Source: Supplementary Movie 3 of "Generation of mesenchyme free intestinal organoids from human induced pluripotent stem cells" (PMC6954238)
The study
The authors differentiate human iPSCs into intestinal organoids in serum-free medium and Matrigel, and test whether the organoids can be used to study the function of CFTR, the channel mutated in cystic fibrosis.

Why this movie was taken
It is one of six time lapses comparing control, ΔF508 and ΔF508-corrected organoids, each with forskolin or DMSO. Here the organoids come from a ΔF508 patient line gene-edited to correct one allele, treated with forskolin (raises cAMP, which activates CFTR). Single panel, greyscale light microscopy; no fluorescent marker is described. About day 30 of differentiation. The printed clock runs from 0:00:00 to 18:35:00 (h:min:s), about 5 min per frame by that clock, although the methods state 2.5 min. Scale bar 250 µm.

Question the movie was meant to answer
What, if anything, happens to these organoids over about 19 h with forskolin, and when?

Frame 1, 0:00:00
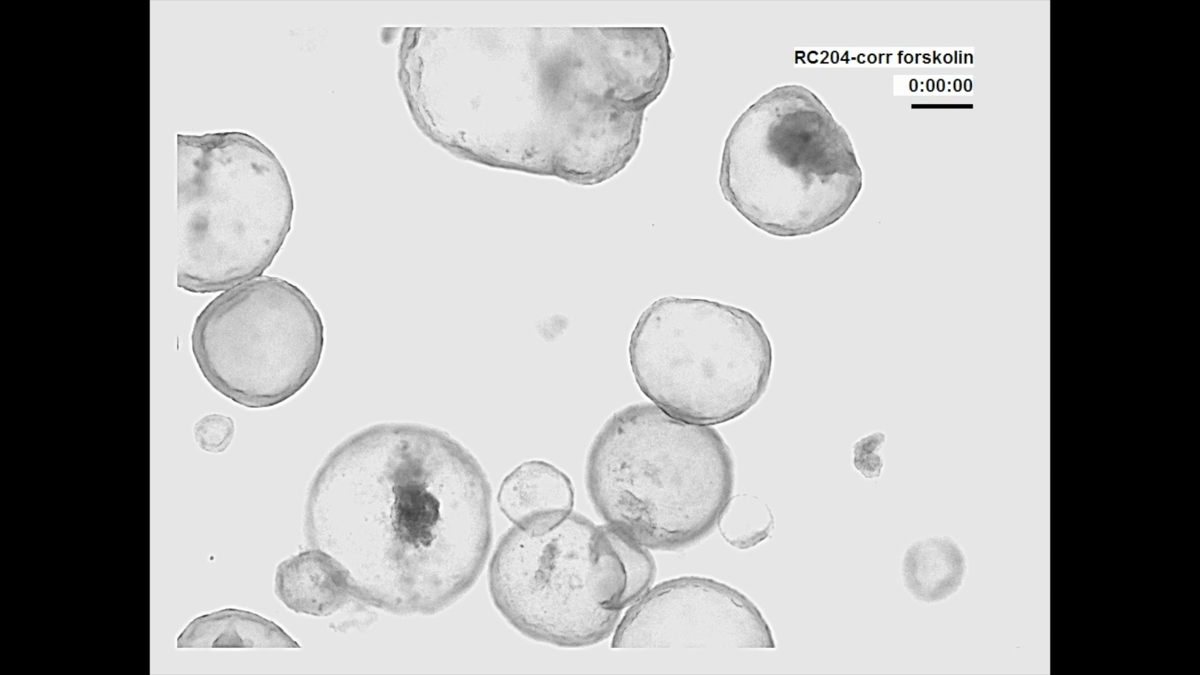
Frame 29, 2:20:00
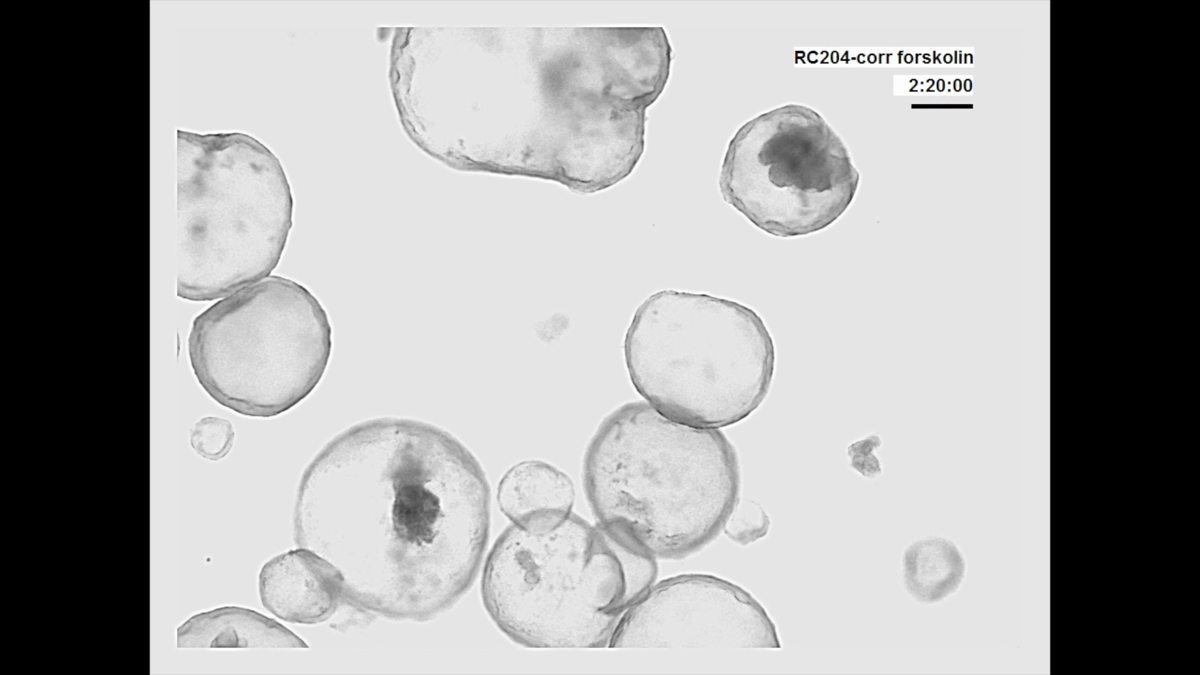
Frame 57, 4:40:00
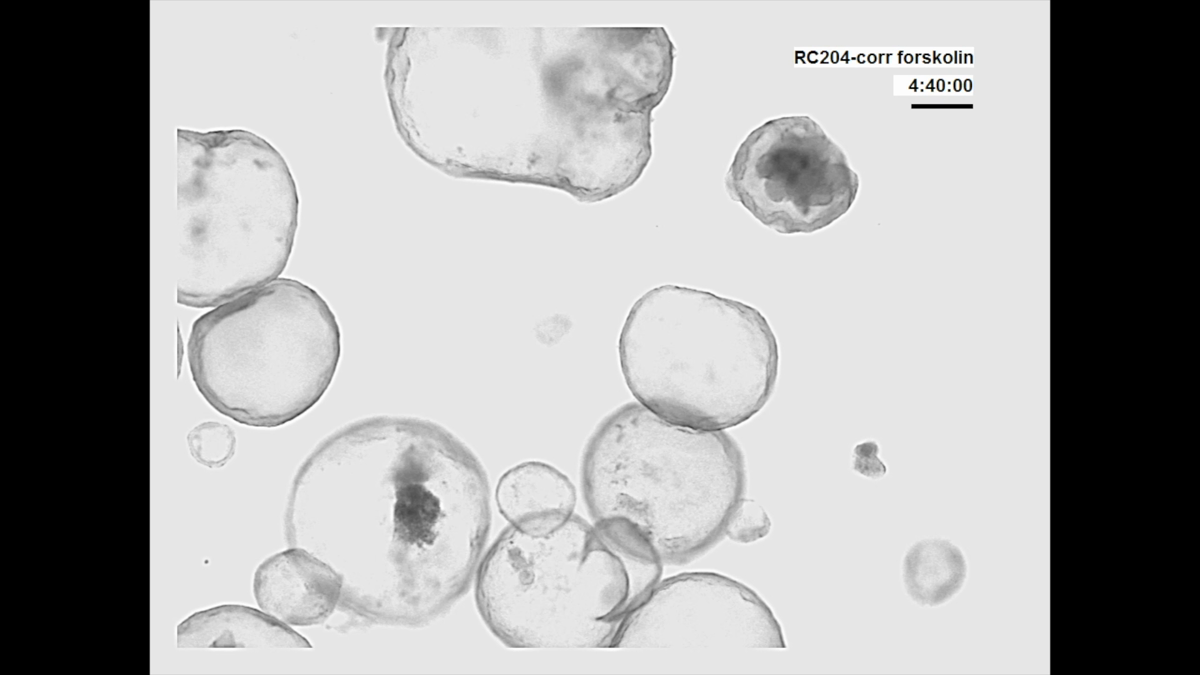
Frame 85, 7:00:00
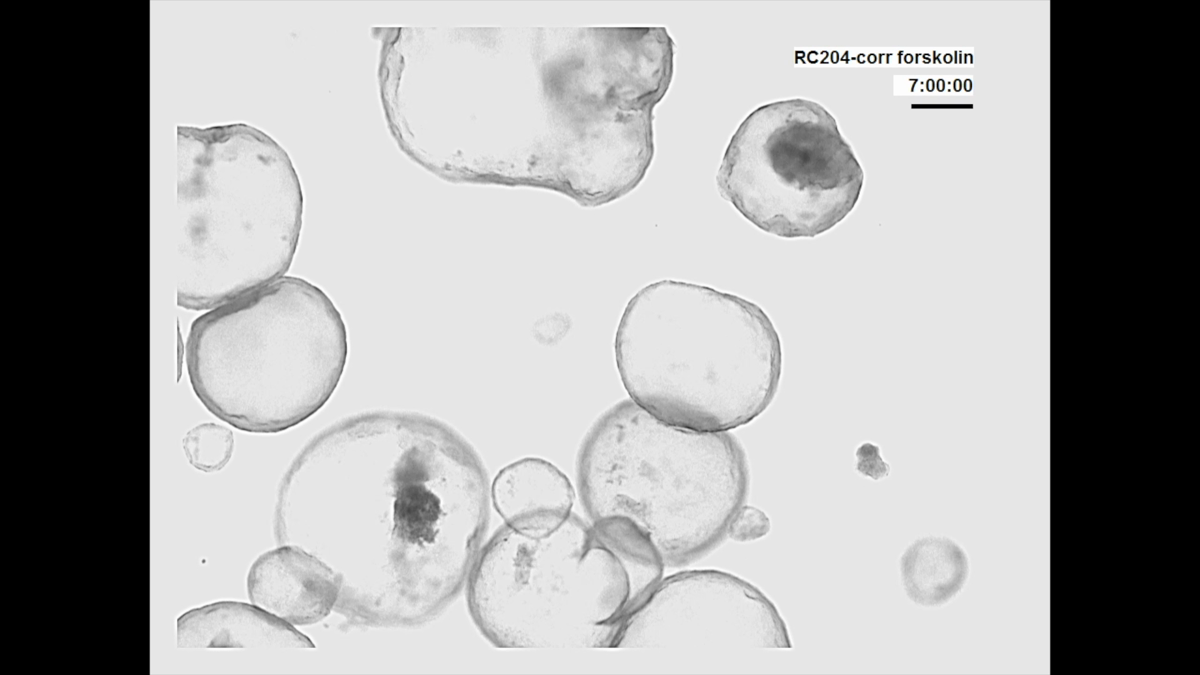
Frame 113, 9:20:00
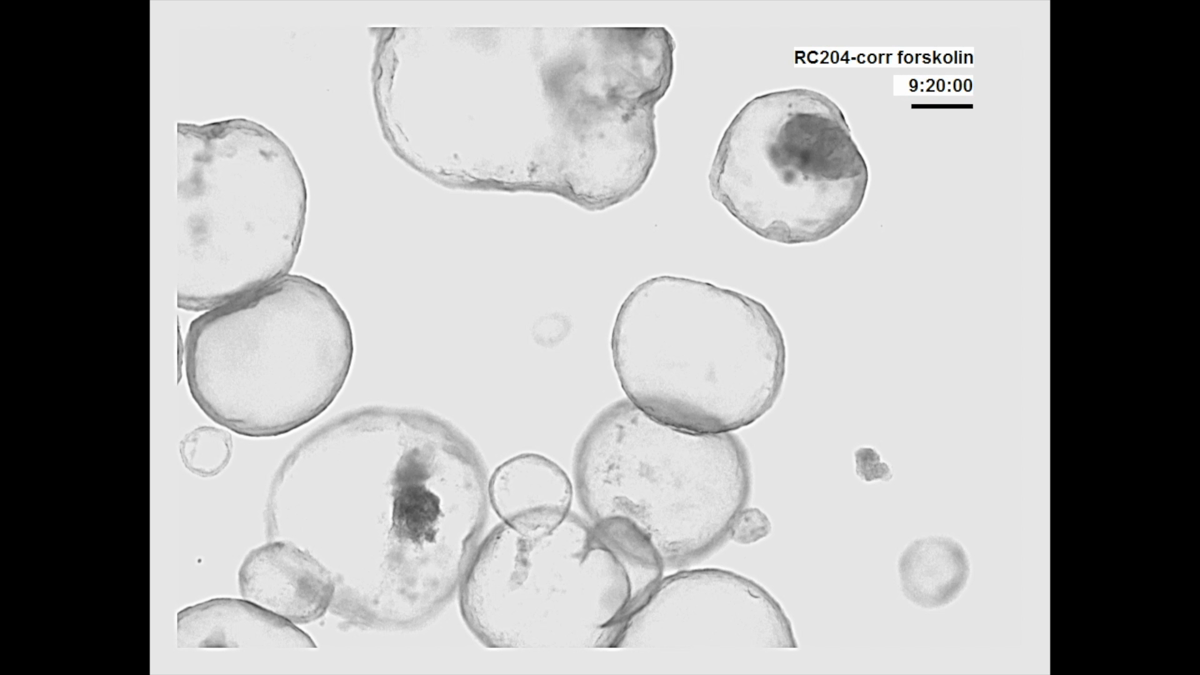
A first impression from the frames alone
One sac drains at its starting size, refills to more than twice that volume, then drains again: no fixed rupture size. The frames show the sac shrinking from about 0:45 to 3:55, refilling, passing its original size, and losing fluid again from about 17:30. The notes suggest a tension-triggered leak, but the first loss began at the starting volume and the second only above twice that volume. A single fixed bursting size or strain therefore does not fit. Possible explanations (inference): repair left a stronger seal, the cells remodelled so that the resting wall area grew, or the leak is episodic and set by the damaged patch next to the clump instead of by stretch. Inflation-deflation cycles are known in other hollow tissues, but a large rise in the failure size between cycles would be informative.

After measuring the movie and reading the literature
Mini-gut sac empties, refills past double, empties again
In one movie, one lab-grown intestinal sac lost about half its volume, refilled steadily for over 13 hours to about 2.35 times its starting size, and then began to shrink again; why it shrank either time was not tested.

What could not be tested comes first. Nothing in these files shows whether fluid leaked out, was absorbed or was squeezed out; how stretched each cell was; or what the sac did before the first frame. The evidence is one sac, in one of six movies, with two losses, the second cut off.

The sac does what the first reader described. Outlined in all 224 frames, its estimated volume is steady for about 25 minutes, falls to 0.54 of the start by 3:55, then refills at about 0.14 starting volumes per hour. It passes its original size at about 7.6 h without a pause, slows after 16.5 h and peaks at 2.35 at 17:25. It then turns sharply and loses 0.23, later 0.36 starting volumes per hour, and is still falling at the end. Two volume formulas agree and both axes change together, so an artefact is unlikely.

The simplest reading is a sac that keeps secreting and sometimes leaks. The steady refill and the sharp second turn fit. Against it, no hole or debris is seen, the first loss begins gradually, and filling had slowed for nearly an hour before the second. Contraction or absorption remain possible.

'No fixed rupture size' holds only narrowly. If the first loss began in the movie, one fixed whole-sac volume cannot explain both losses of this sac. If it was the tail of an earlier drain, even that is open: the sac was slightly less round at the start than at equal size on refill. A fixed strain is not excluded, since cells may have divided or rearranged over 13 hours. The wall band was only a little thinner at the second loss (12 against 15 pixels, crude). The side near the clump retracts most in both losses, but also moves most on early refill, so no leak is placed.

A full cycle was seen in 0 of 5 other movies, by eye. Single losses appear in 2 of 5, one with forskolin and one with DMSO.

Fig. 7 and Supplementary Fig. 7 plot swelling only. A reviewer noted 'shrinking and growing organoids'; the authors did not analyse it.

The nearest known paper, PMC7903752, reports organoids that collapse and expand again, and models rupture at a limiting distance between cells. Hydra spheroids do likewise (PMC8664257). What is left as new is one large intestinal sac with two unequal onset volumes: a new case of a known behaviour, and only a weak hint of a rising limit.

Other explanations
1. First loss is a start-of-assay disturbance (medium change, handling) or the tail of an earlier drain, second is ordinary overfilling: about 40%, compatible with the leak account. For: below 0.99 by 35 min; early shrinkage also in 2 of 5 other movies. Against: most sacs in the same field swell from the start. Untested: nothing before frame 1 is available.
2. Leak set by a weak patch at the dense clump: about 20%. For: the upper-right side retracts most in 2 of 2 losses. Against: the same side moves most on early refill, so it may simply be the freer side. No leak site seen.
3. Actomyosin contraction or net absorption without a breach: about 25%. For: slow, smooth first loss; thick wall at the minimum (which passive fluid loss also gives). Against: the kink at frame 210; forskolin should favour secretion. Untested.
4. Projection artefact (rotation, focus, text): under 3%. Both axes change together and two volume estimates agree. Drift could not be checked with a fixed speck (a check failed), but drift does not change area.

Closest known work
Nearest, opened in passages: PMC7903752, Hof and colleagues 2021, pancreas and cholangiocarcinoma organoids. Same: sacs inflate, collapse to about their initial size and expand again; modelled as secretion, rupture when the average distance between neighbouring cells passes a limit, and efflux, with cell division and size setting the pattern. A limit per cell lets the whole-sac size at collapse rise as cells are added, so unequal sizes are expected there (my inference). Differs: other tissues, no forskolin in the passages read, 30 min light-sheet interval; oscillations common below 400 um and much rarer above, while this sac is about 590-775 um. I read passages only and did not find a table of successive failure sizes; one may exist.
PMC8664257, opened in passages, Hydra: osmotic inflation, rupture at a critical stretch, repeated cycles whose amplitude later falls.
PMC11925399 (abstract only), Hydra: repeated rupture at strain sites. PMC12807866 (abstract only): permeability lowers lumen pressure in pancreatic organoids. Ruiz-Herrero and colleagues: known only as cited in PMC7903752; not returned by a check.
Left as new: one iPSC-derived intestinal sac, larger than the usual oscillating size, measured at 5 min steps, with two unequal onset volumes.

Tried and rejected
Two segmentations failed (crop cut the top; label merged with the sac after 11 h); only a check is used. Sector-by-sector retraction as a leak locator: rejected after the refill control. Wall thickness as a strain gauge: too crude, saturated at the minimum, and only 15 to 12 px between the two onsets. Circle fit to the small neighbouring sac: unstable early, its 'volume 1.67x' not relied on. Speck as drift marker: failed. Not done: segmentation of the other five movies, so absence there is by eye only. No tool calls remained for further tests.

